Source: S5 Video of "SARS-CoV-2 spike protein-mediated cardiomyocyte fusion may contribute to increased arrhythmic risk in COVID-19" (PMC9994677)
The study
The authors transfect heart muscle cells, made from human induced pluripotent stem cells (hiPSC-CMs), with a plasmid for the SARS-CoV-2 spike protein. They then examine cell shape, electrical activity and calcium handling, compared with untransfected or mock-transfected cells.

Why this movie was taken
It is one of several calcium recordings of spike-transfected cells. The cells are loaded with the calcium dye Fluo-4 (green, brighter when calcium rises). The spike used for calcium imaging carries no fluorescent tag, so the green is the dye, not the spike protein. The cells are kept at 37°C and electrically field-stimulated at 1 Hz throughout. Single panel, light microscope, 40X objective. The methods give 20 ms per frame for 20 s; the file has 1000 frames but only about 500 distinct ones, so the true frame interval here is unsure. No clock or scale bar is printed.

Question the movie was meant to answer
How does calcium behave over time and across the field in spike-transfected heart cells during 1 Hz stimulation?

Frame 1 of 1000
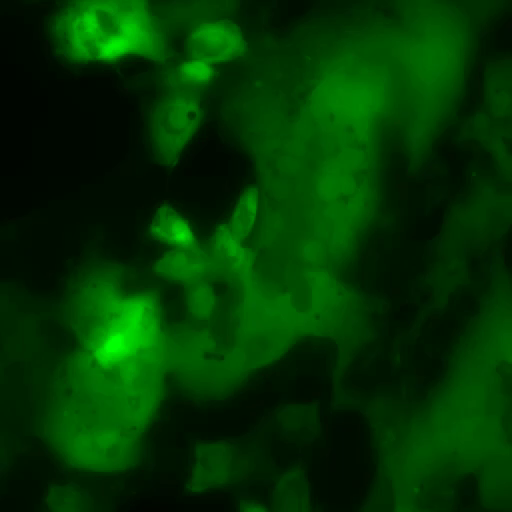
These are human stem cell-derived heart muscle cells expressing the viral spike protein, and the recording asks whether they still turn each electrical stimulus into one clean rise and fall of calcium. Normally, a pulse depolarises the membrane, L-type channels admit a little calcium, and ryanodine receptors on the sarcoplasmic reticulum release more, triggering contraction. SERCA and the sodium-calcium exchanger then clear it before the next beat. Gap junctions spread excitation, so coupled cells should flash together once a second. Irregular, skipped or extra transients, or slow waves within a cell, would point to faulty release or excitability, though blaming spike needs the control recordings.

The cells form an uneven culture: broad, thick clusters whose cell borders are hard to make out, probably coupled myocytes, beside small spindle-shaped or rounded cells at their edges and cell-free gaps. One rounded cell shows its nucleus and a dye-excluding vacuole. Fluo-4 is moderate across the large clusters and strongest in a few small cells and in one patch of the lower cluster. Those could have high resting calcium, perhaps from stress, but dye loading and thickness also set brightness, so one frame cannot tell whether the clusters are at rest or mid-transient. Nor does it show which cells express spike.

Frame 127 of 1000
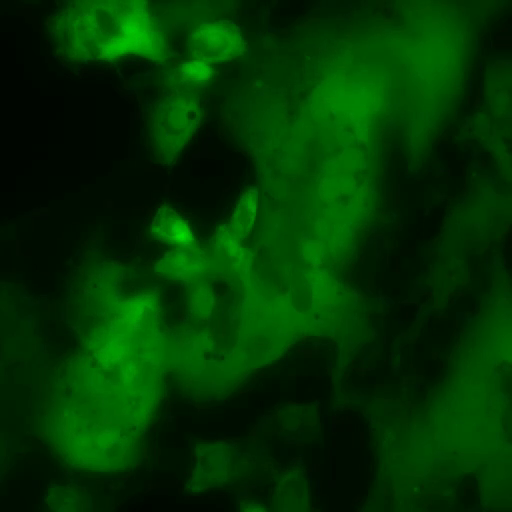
Two slow calcium waves are crossing and leaving their cells. In the lower cluster, Fluo-4 peaks first in one patch, about 0.5 s later at the upper tip and about 0.8 s later in the shoulder beyond, while the patch itself fades until it nearly matches its neighbours. So this patch was in a release event, rather than holding high resting calcium as I suggested. Ryanodine receptors are probably triggering one another along the cell, and SERCA and the sodium-calcium exchanger halve the patch's rise about 1 s after its peak (at 20 ms per frame, because untransfected sister cells paced at 1 Hz beat every 50 frames).

In the large cell beside the upper gap, the signal around the nucleus dims while the opposite flank peaks about 1 s later, which again suggests a slow wave.

Pacing also reaches the culture, but weakly. Twice, one second apart, the spindle cells, the small cells beyond the lower gap and parts of the lower cluster rise together within about 0.2 s and then decay. The field changes by only 2 to 3%, against about 40% in an untransfected field. Whether spike causes this needs matched controls.

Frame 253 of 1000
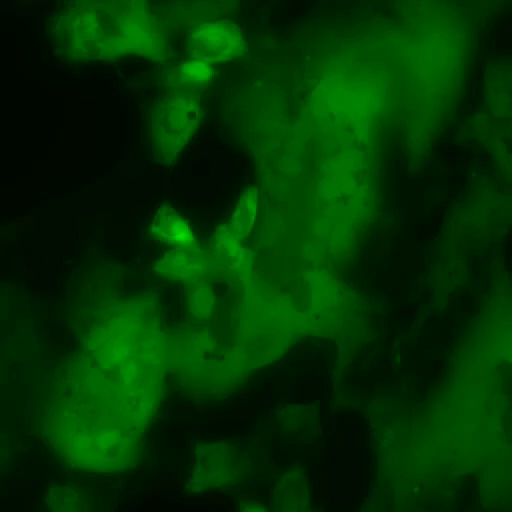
The lower cluster and the large cell by the upper gap are finishing their waves. In the cluster, the patch had already lost most of its calcium, so the larger fall now comes at the upper tip and shoulder, which filled last and clear last before levelling off near the surrounding cells. In the large cell, the bright flank fades more gradually and the signal evens out around the nucleus, as expected once a slow wave has crossed and SERCA and the sodium-calcium exchanger are removing what it released. Clearance therefore works in both, over 1 to 2 s.

Three stimuli fall in these 2.5 s, and each is followed by a small shared transient. The spindle cells show it best: Fluo-4 climbs within about 0.25 s, by up to 15 to 20% at the far end of one spindle cell, then decays until the next beat. The lower cluster, upper rounded cell and wedged cell change by only a few percent. Stimuli therefore do capture excitable cells, but most of the field releases little calcium per beat. The steep upstroke locked to pacing suggests that these small bright cells are myocytes, although their high baseline may still reflect heavy dye loading.

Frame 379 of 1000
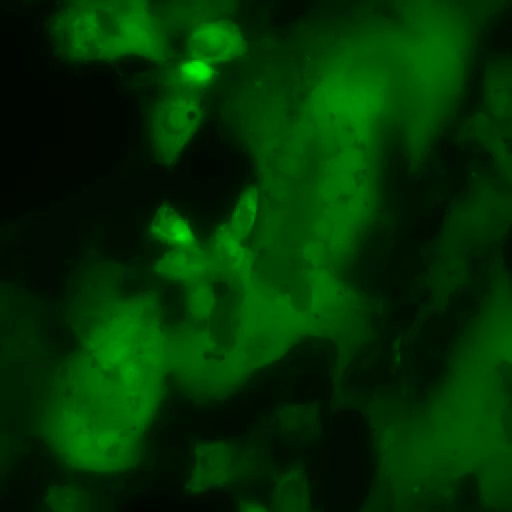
One small cell wedged between two rounded cells above the upper gap has begun a large calcium release of its own. Its Fluo-4 first decays from a small paced transient, then turns upward at the moment of a stimulus and climbs for about 1.4 s before starting to fall. A paced myocyte's upstroke takes a fraction of a second, and this cell's own ordinary beats are quick and small. The stimulus may therefore have set off a prolonged release, probably through ryanodine receptors reopening one another; IP3 receptors could contribute. The rounded cells touching it do not share the slow rise, so this release does not pass to them.

At the lower margin of the dim part of the central cluster, a small area also brightens briefly after one stimulus, by roughly 40%, and a round body beside it follows more slowly. This looks like a local release that fails to spread.

The small shared transient returns with each stimulus, clearest in the spindle cells and also visible in the lower cluster and upper rounded cell. Two kinds of activity now coexist: weak beats in step across cells, and large slow releases confined to single cells.

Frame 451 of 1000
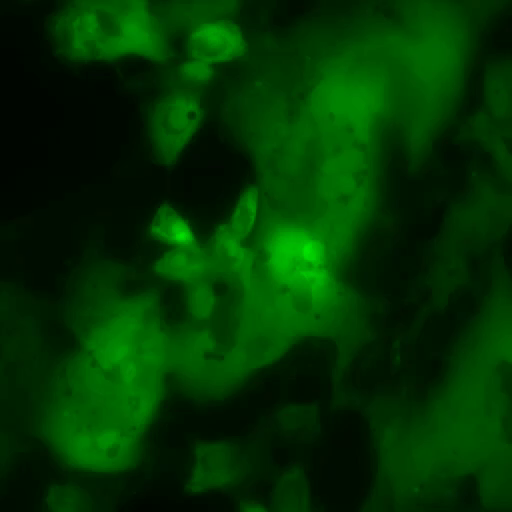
A previously dim part of the central cluster is now releasing calcium. Fluo-4 first rises along its lower edge, between two stimuli, then the signal moves up through the dim area and intensifies over about 0.9 s without visibly peaking. This moving front looks like a calcium wave, probably ryanodine receptors triggering one another, rather than the near-simultaneous release of a paced action potential. It starts close to the margin where a brief local release had failed to spread, so this may be a favoured site that has now recruited enough of its surroundings. The round body there is caught up in the larger event.

Meanwhile, the small cell between the rounded cells clears most of its calcium within about 1 s and falls well below the level it held before its release, so slow clearance is not universal here. It had probably been sitting at raised calcium, and the release was followed by strong removal by SERCA and the sodium-calcium exchanger.

The adjoining spindle cells do not join the wave, but they keep giving small, quick transients with each stimulus. The slow front and the paced beats are thus separate processes, although cell borders within the cluster remain unclear.

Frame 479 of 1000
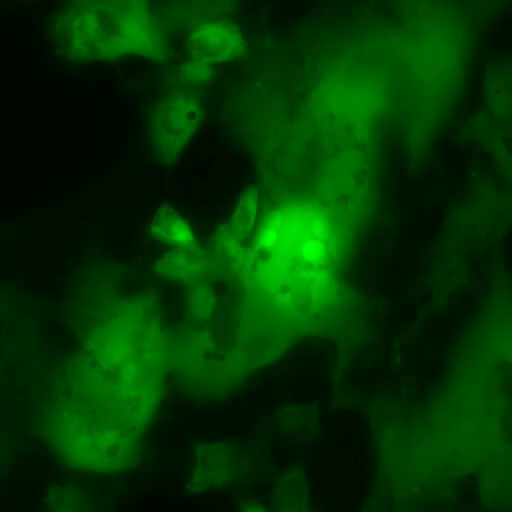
The calcium wave in the central cluster keeps spreading instead of dying out at its source. Over about 0.6 s, Fluo-4 advances upward and toward the spindle cells, while the territory behind the front also grows brighter and has not clearly peaked. The front moves steadily through the gap between two stimuli, so it needs no new excitation to advance. This fits regenerative release, probably each group of ryanodine receptors triggering the next; a paced action potential should bring the whole cell up nearly together.

The round body brightens early, and a second oval one near the spindle cells lights up later, as the front reaches it. They are probably nuclei, filling with calcium through nuclear pores, so this could be a binucleate myocyte or overlapping cells.

The wave's upper edge stays distinct against the unresponsive cluster, and the adjoining spindle cells do not take up the wave; on the lower side it fades more gradually.

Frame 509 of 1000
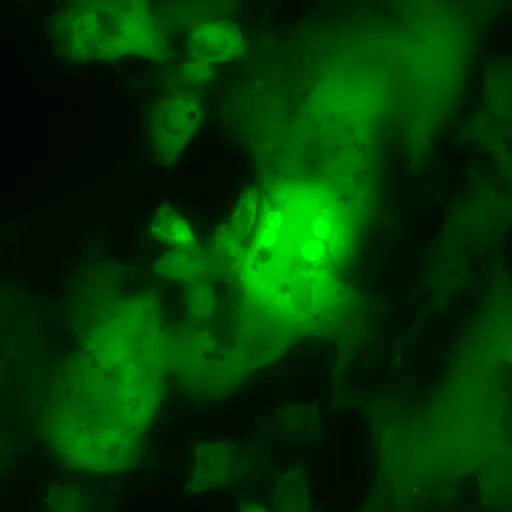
The calcium wave now fills most of one shared territory in the central cluster. Over about 0.6 s, Fluo-4 extends further upward and brightens along the flank below the spindle cells, where it ends at a sharp edge, probably a cell border. No part has clearly begun to clear, so release still keeps pace with SERCA and the sodium-calcium exchanger.

Four bright round bodies now stand out, two on each side, correcting my binucleate reading. If they are nuclei, their shared rise suggests either several well-coupled myocytes or one multinucleate cell. In other work, spike expressed in hiPSC-derived myocytes fuses them into syncytia (PMC8610601), so fusion is possible here, but the membranes are not resolved. An oval body at the lower side stays darker than the calcium around it; it is probably the nucleus of an overlapping cell.

A stimulus falls at the start of this interval. The spindle cells answer with their usual small, quick transient and the lower cluster with a brief rise in its shoulder and middle. They beat with the pacing but do not join the wave, so the central release is confined to its own unit even while excitation reaches cells around it.

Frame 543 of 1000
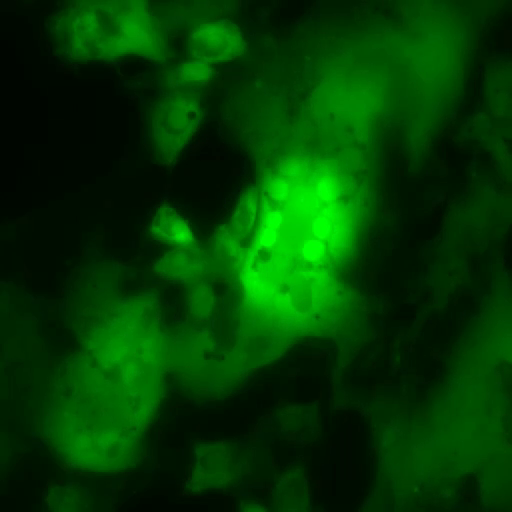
The calcium wave still advances at its upper edge while its older territory starts to recover. Over about 0.7 s, the front reaches two more round bodies, one on each side, and Fluo-4 begins to rise beyond them. Meanwhile the cytoplasm between the earlier bodies dims slightly, so SERCA and the sodium-calcium exchanger are probably starting to outpace release there. The earlier bodies stay bright, as expected of nuclei: in paced rat myocytes, nuclear calcium rises later and decays more slowly than cytoplasmic calcium, largely because it moves through the pores (PMC6373492).

At least six probable nuclei now share this wave, lighting up in sequence without an obvious halt at a border. This strengthens the case for a multinucleate, possibly spike-fused cell, though tightly coupled myocytes remain possible.

The small cell wedged between the rounded cells brightens again, from its low post-release level. This rise begins at a stimulus and is moderate, so it is a stronger paced transient rather than a second full release; its sarcoplasmic reticulum is probably refilling. The spindle cells give their small beat at the same moment.

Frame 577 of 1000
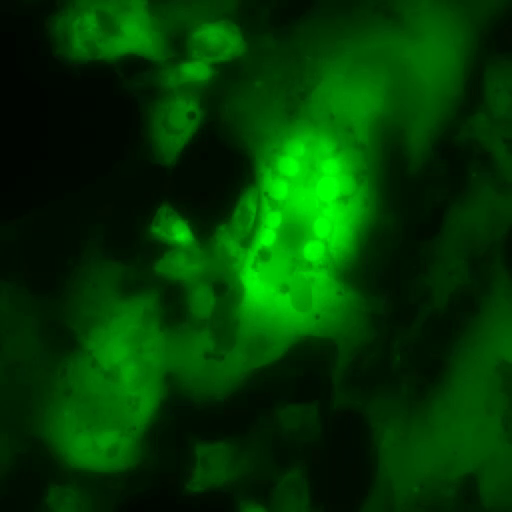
The calcium wave keeps moving up the central unit while recovery deepens behind it. Over about 0.7 s, Fluo-4 lights further round bodies in sequence, bringing the total to about ten, in two rows around a common interior. The cytoplasm between the middle bodies meanwhile darkens into a distinct trough, but the bodies beside it fade much less. That lag supports their being nuclei that lose calcium through their pores, and so many in one continuous wave makes a syncytium more likely, though the missing membrane label still leaves coupled myocytes possible.

Recovery starts in this interior rather than at the lower edge where the wave began, which stays bright. Local SERCA uptake may be stronger in the interior, or release briefer. The territory just below the starting point filled late, because the wave also spread slowly downward, so its brightness is partly a matter of timing.

The wave has now lasted about 3.4 s, through three stimuli, yet the front advances smoothly with no sudden whole-unit rise. It therefore behaves as self-propagating release, not a paced transient.

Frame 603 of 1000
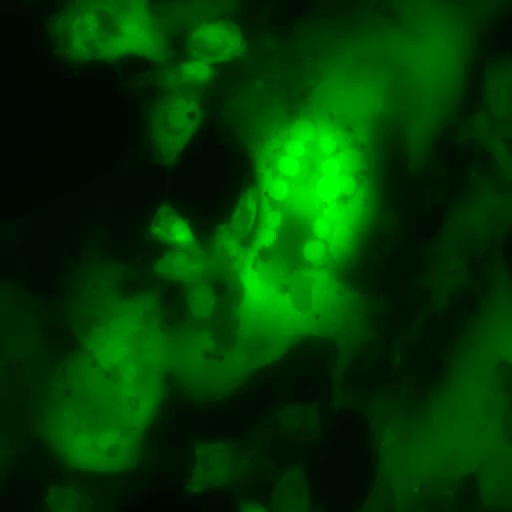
The calcium wave is reaching the upper end of the central unit as recovery spreads behind it. Over about 0.5 s, Fluo-4 lights further round bodies at the top and outer side, making about twelve, and the two rows now close into an arch. Beyond the arch the cluster is still dim. In other work, syncytia of spike-expressing hiPSC-derived myocytes often have their nuclei in clusters or rosettes (PMC8610601), so this layout favours fusion, though membranes are still unlabelled.

The cleared interior widens and deepens toward the lower side, and the two lower bodies beside the spindle cells now fade as well. Calcium is probably leaving these nuclei through their pores as SERCA and the sodium-calcium exchanger lower the cytoplasm around them. Even the lower edge, where the wave began, starts to dim, while the outer flank stays high.

One stimulus falls here, and the spindle cells and the small wedged cell answer it with small transients that are already decaying by the end. The front does not jump with it.

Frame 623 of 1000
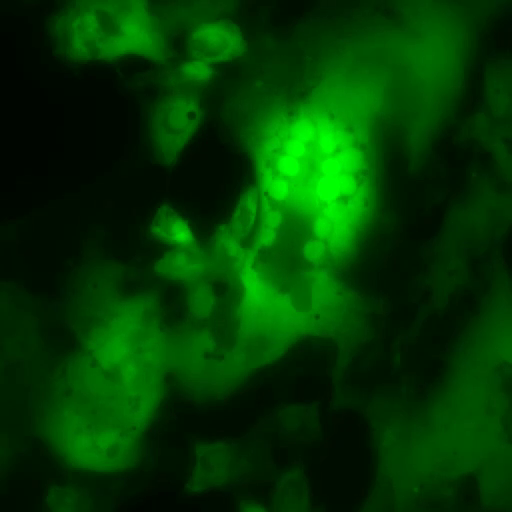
The calcium wave has slowed at the upper end of the central unit, while clearance takes over the lower half. Over about 0.4 s, Fluo-4 rises only along the upper and outer rim, where further probable nuclei become distinct, and the cluster beyond does not yet join. The cleared interior deepens and spreads toward the lower edge, and its upper boundary creeps toward the still-bright arch. In the upper half, recovery thus follows the order of release, as expected if each region starts clearing once its own ryanodine receptors close.

The lower nuclei keep fading but stay brighter than the cytoplasm between them, again fitting delayed loss through their pores. The dark oval body dims along with the interior, so part of its earlier signal was probably out-of-focus light from this unit; whether it belongs to a separate cell remains open.

The wedged cell and the spindle cells are decaying from the previous paced transient. No stimulus falls within this interval, and after more than 4 s the wave still moves between beats as it does during them.

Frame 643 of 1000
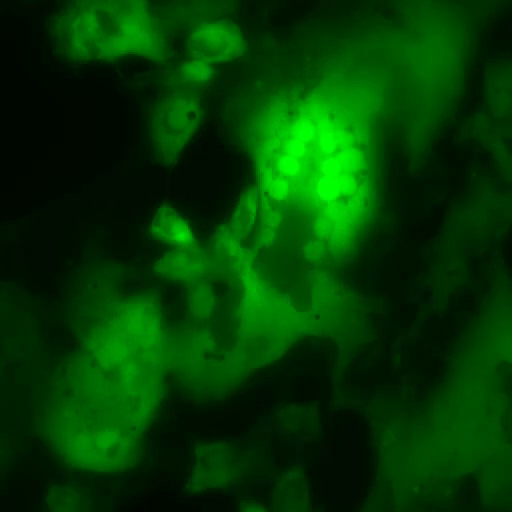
A stimulus has just raised calcium across several cells at once while the central unit recovers. Over about 0.3 s, Fluo-4 climbs steeply in the lower cluster, the spindle cells, the upper rounded cell and the small cells beyond the lower gap. The response is a few percent in most of these but about 50% in the cluster's shoulder facing the central unit, which ends at a sharp edge, probably a cell border. There the stimulus probably triggered a larger local release from refilled stores. The wedged cell rises as well.

In the central unit, the lower nuclei and the junction beside the spindle cells keep dimming, and the cleared interior darkens and edges upward. SERCA and the sodium-calcium exchanger probably now dominate there. The upper arch stays bright and the wave is still creeping outward at its rim, gradually and without a jump at the stimulus.

The same pulse therefore gives quick, small transients in the surrounding cells but leaves the slow wave's course unchanged.

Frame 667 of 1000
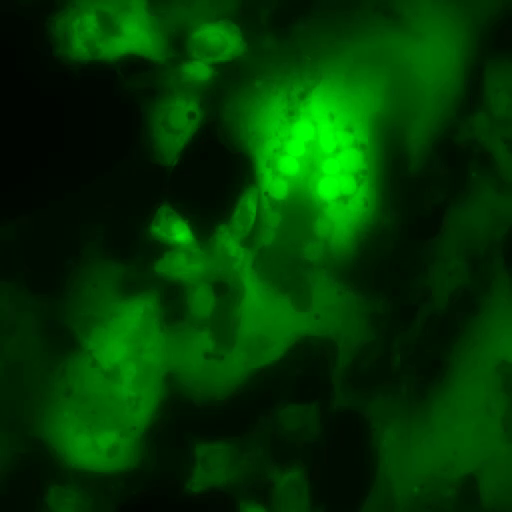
The calcium wave is still creeping beyond the upper end of the central unit. Over about 0.5 s, Fluo-4 rises above and outside the topmost nuclei, bordered on one side by a sharp oblique edge that is probably a cell boundary. The front advances gradually and more slowly than at first, as expected if ryanodine receptors are still recruiting one another but less readily. It has now run for about 5 s, through five stimuli, without a jump at any of them.

Behind it, the lowest nuclei fade almost to the level of the cleared cytoplasm, and the outer flank begins to recede from its lower end. The nuclei are probably emptying through their pores into cytoplasm already cleared by SERCA and the sodium-calcium exchanger. The nuclei of the arch stay bright.

The local release in the lower cluster's shoulder is over almost as fast as it came: most of its rise is gone within this half second. The spindle and rounded cells also decay from the same beat, so clearance is brisk wherever release is brief.

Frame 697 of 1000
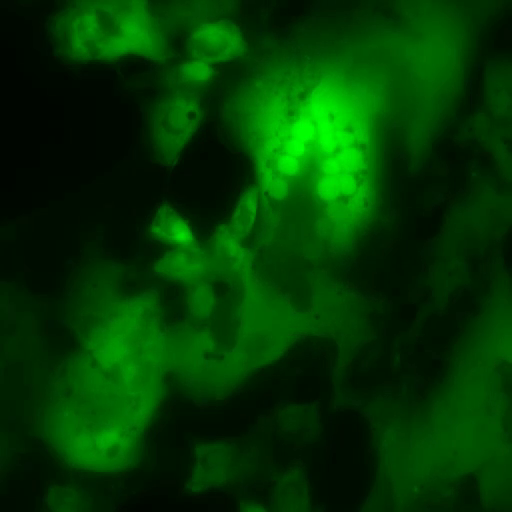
Clearance is now overtaking the calcium wave in the central unit, although the rim at its upper end still fills. Over about 0.6 s, the cleared interior pushes upward between the two rows of probable nuclei, and the lower edge where the wave began dims further. The lowest nuclei have almost merged with the cytoplasm, and the next ones up, at the feet of the arch, are starting to fade. The nuclei thus empty in roughly the order they filled, as expected if each loses calcium through its pores once SERCA and the sodium-calcium exchanger have cleared the cytoplasm around it. The top of the arch, where release came later, stays bright.

A stimulus falls within this interval. The small wedged cell and upper rounded cell step up with it, as do the spindle cells, and then hold or begin to decay; these are paced transients, not a new full release in the wedged cell. The lower cluster's upper part keeps easing, but its lower end starts a local release a fraction of a second after the beat, so different parts of the cluster still release at different times.

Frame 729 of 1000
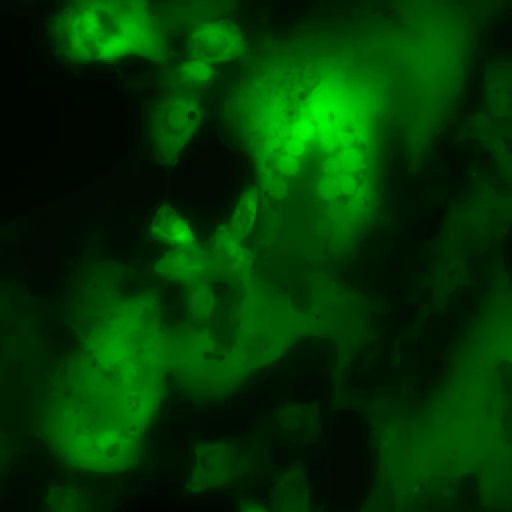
The large cell beside the rounded cells has started a new calcium release while the central unit continues to recover. Fluo-4 builds in its cytoplasm over about 0.4 s, most strongly around the nucleus and along the lower flank, while the nucleus stays darker. That fits release from the sarcoplasmic reticulum, with calcium only later passing through the nuclear pores. It begins between two stimuli and rises unevenly, so it is probably a spontaneous local wave, in the cell where I described one early on. Fluo-4 in this cell had been creeping upward for several seconds, as if calcium built up until ryanodine receptors opened. Its rounded neighbours do not follow.

In the central unit, the probable nuclei down both sides of the arch now fade clearly, those at its feet most, and the cleared interior reaches slightly higher between them. The region around and above the topmost nuclei filled last and still holds its calcium, with slight further filling at its outer rim. The wedged cell stays level. No stimulus falls until the very end of this interval, so the cells that beat with pacing are between beats.

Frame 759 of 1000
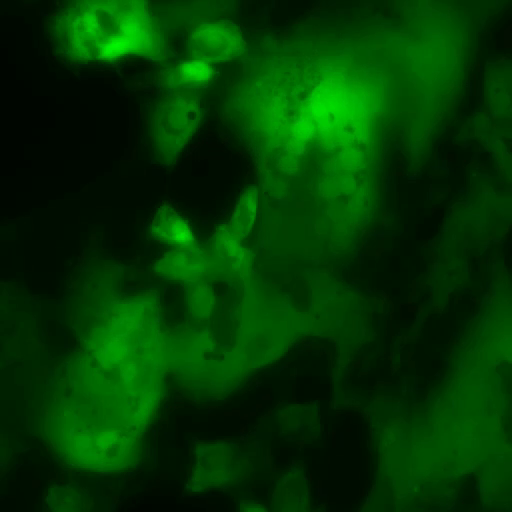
The central unit is now clearing calcium across almost its whole territory. Over about 0.6 s, the probable nuclei along both sides of the arch lose much of their Fluo-4 signal and start to blend into the cytoplasm. The patch beyond the topmost nuclei, last to fill, passes its peak and is now the brightest part, and the wave's outer limit has stopped advancing. SERCA and the sodium-calcium exchanger are probably restoring low cytoplasmic calcium, which draws it out of the nuclei.

The large cell's release meanwhile travels from around its nucleus into the flank facing the rounded cells, while the nucleus stays darker. That resembles its early wave, so the same sites may be initiating release again.

The wedged cell begins its second large release. Its Fluo-4 turns upward right at the stimulus that opens this interval and then climbs steadily, far beyond its ordinary beats, just as its first release did. A stimulus may therefore trigger the release once its stores are full enough. The upper rounded cell and spindle cells show only their small paced transient.

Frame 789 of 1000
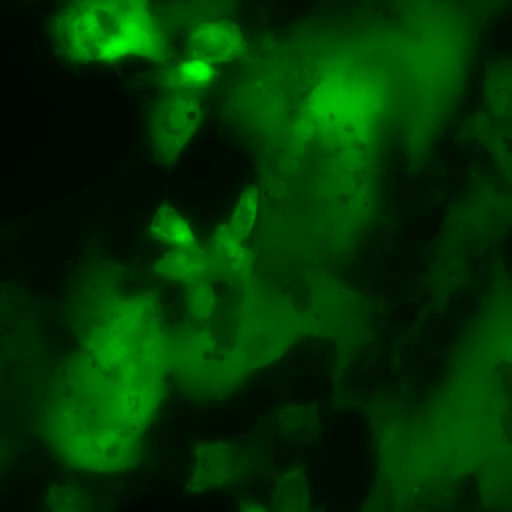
The central unit is nearing the end of its recovery, with calcium falling across the whole upper arch. Over about 0.6 s, the probable nuclei along both sides lose most of their remaining contrast with the cytoplasm, as expected if they have almost equilibrated through their pores with cytoplasm cleared by SERCA and the sodium-calcium exchanger.

The speckled territory on the gap side of the oblique edge fades almost to background, while the patch across that edge dims but stays clearly brighter. The patch filled about 0.6 s later and was brighter before the wave arrived, so late filling plus its higher baseline can explain this; the edge could still mark a separate or overlapping cell.

The wedged cell climbs close to its peak, and the large cell stays high, with its wave still filling the flank facing the rounded cells. A stimulus falls here: the spindle cells and upper rounded cell give their small transient, and one spot in the lower cluster's middle brightens by about a quarter within 0.2 s of it. That spot is probably a local release set off by the beat, larger than the response around it.

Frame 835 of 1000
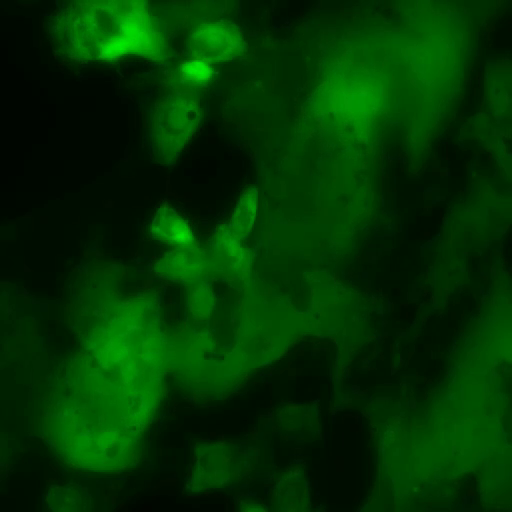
The central unit has almost completed its calcium cycle. Over about 0.9 s, the remaining probable nuclei along the gap side of the arch blend into the cytoplasm, so calcium leaving through their pores has nearly equilibrated with what SERCA and the sodium-calcium exchanger have cleared. The patch beyond the topmost nuclei also keeps fading, without a new rise, but stays the brightest part because it filled last and started brighter. From first rise to near recovery, the unit took about 8.5 s, although any one place stayed high for only about 3 to 4 s. Much of the territory is now dimmer than before the wave, so calcium had probably been raised there beforehand, and removal has overshot that level.

The wedged cell passes its peak and starts to clear. The large cell clears around its nucleus while its flank toward the rounded cells is still filled, the same order as its release. The lower cluster's local release decays over about half a second. One stimulus falls here, and the upper rounded cell and spindle cells answer with a small transient.

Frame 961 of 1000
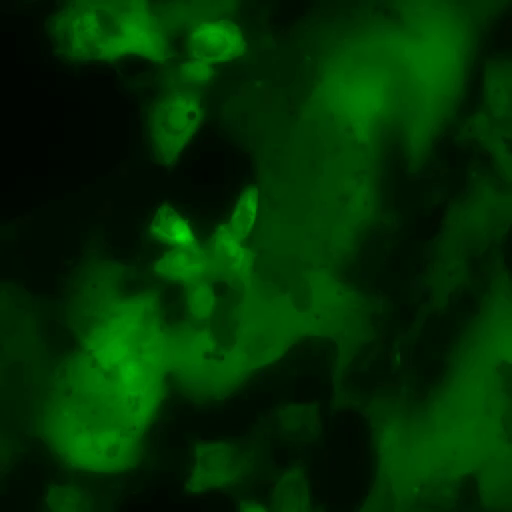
The active cells are now returning toward rest, and no new large release replaces theirs. The wedged cell loses most of its second release within about 1 s, then levels off below the level it held before that release; SERCA and the sodium-calcium exchanger therefore still work briskly there. The large cell clears later and more gradually. Fluo-4 fades last in the flank facing the rounded cells, where its wave arrived late.

The patch beyond the topmost nuclei of the central unit keeps dimming until it nearly matches the cluster beside it, now about a quarter below its own level before the wave. Calcium there was probably raised beforehand and has been pumped out since. The rest of the unit does not start another wave, but Fluo-4 creeps up again at its lower edge, where the last wave began; this could be early reloading.

Two stimuli fall in these 2.5 s. Each brings the small quick transient in the spindle cells, the small cells beyond the lower gap and the wedged cell once it has cleared. The upper rounded cell shows it too while its slower modest rise subsides, so the paced response outlasts all the slow waves.

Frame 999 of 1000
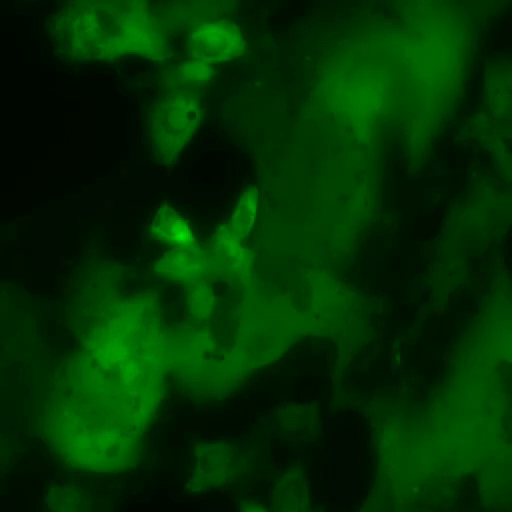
The field is mostly quiet apart from one more weak paced beat. The stimulus in this 0.8 s interval raises Fluo-4 quickly in the spindle cells, the upper rounded cell and the small wedged cell, where the step is about 15%. The wedged cell's rise is quick and soon levels off, like its other paced transients, and is much smaller than its two full releases, which peaked about 9 s apart. Its sarcoplasmic reticulum is probably refilling through SERCA, but no third full release has begun.

The lower cluster's middle eases from a local release, and the central unit stays cleared, below its level before the wave.

In this recording, then, two kinds of calcium signal run side by side. A weak transient follows every 1 Hz stimulus, in step across many cells but only a few percent in size for most. Large slow waves, lasting seconds, stay inside single cells or one multinucleate unit and follow their own timing, though some local releases start at a beat. The dozen or so probable nuclei sharing one wave still favour a syncytium. Fusion needs membrane labelling, and a role for spike needs matched control recordings.

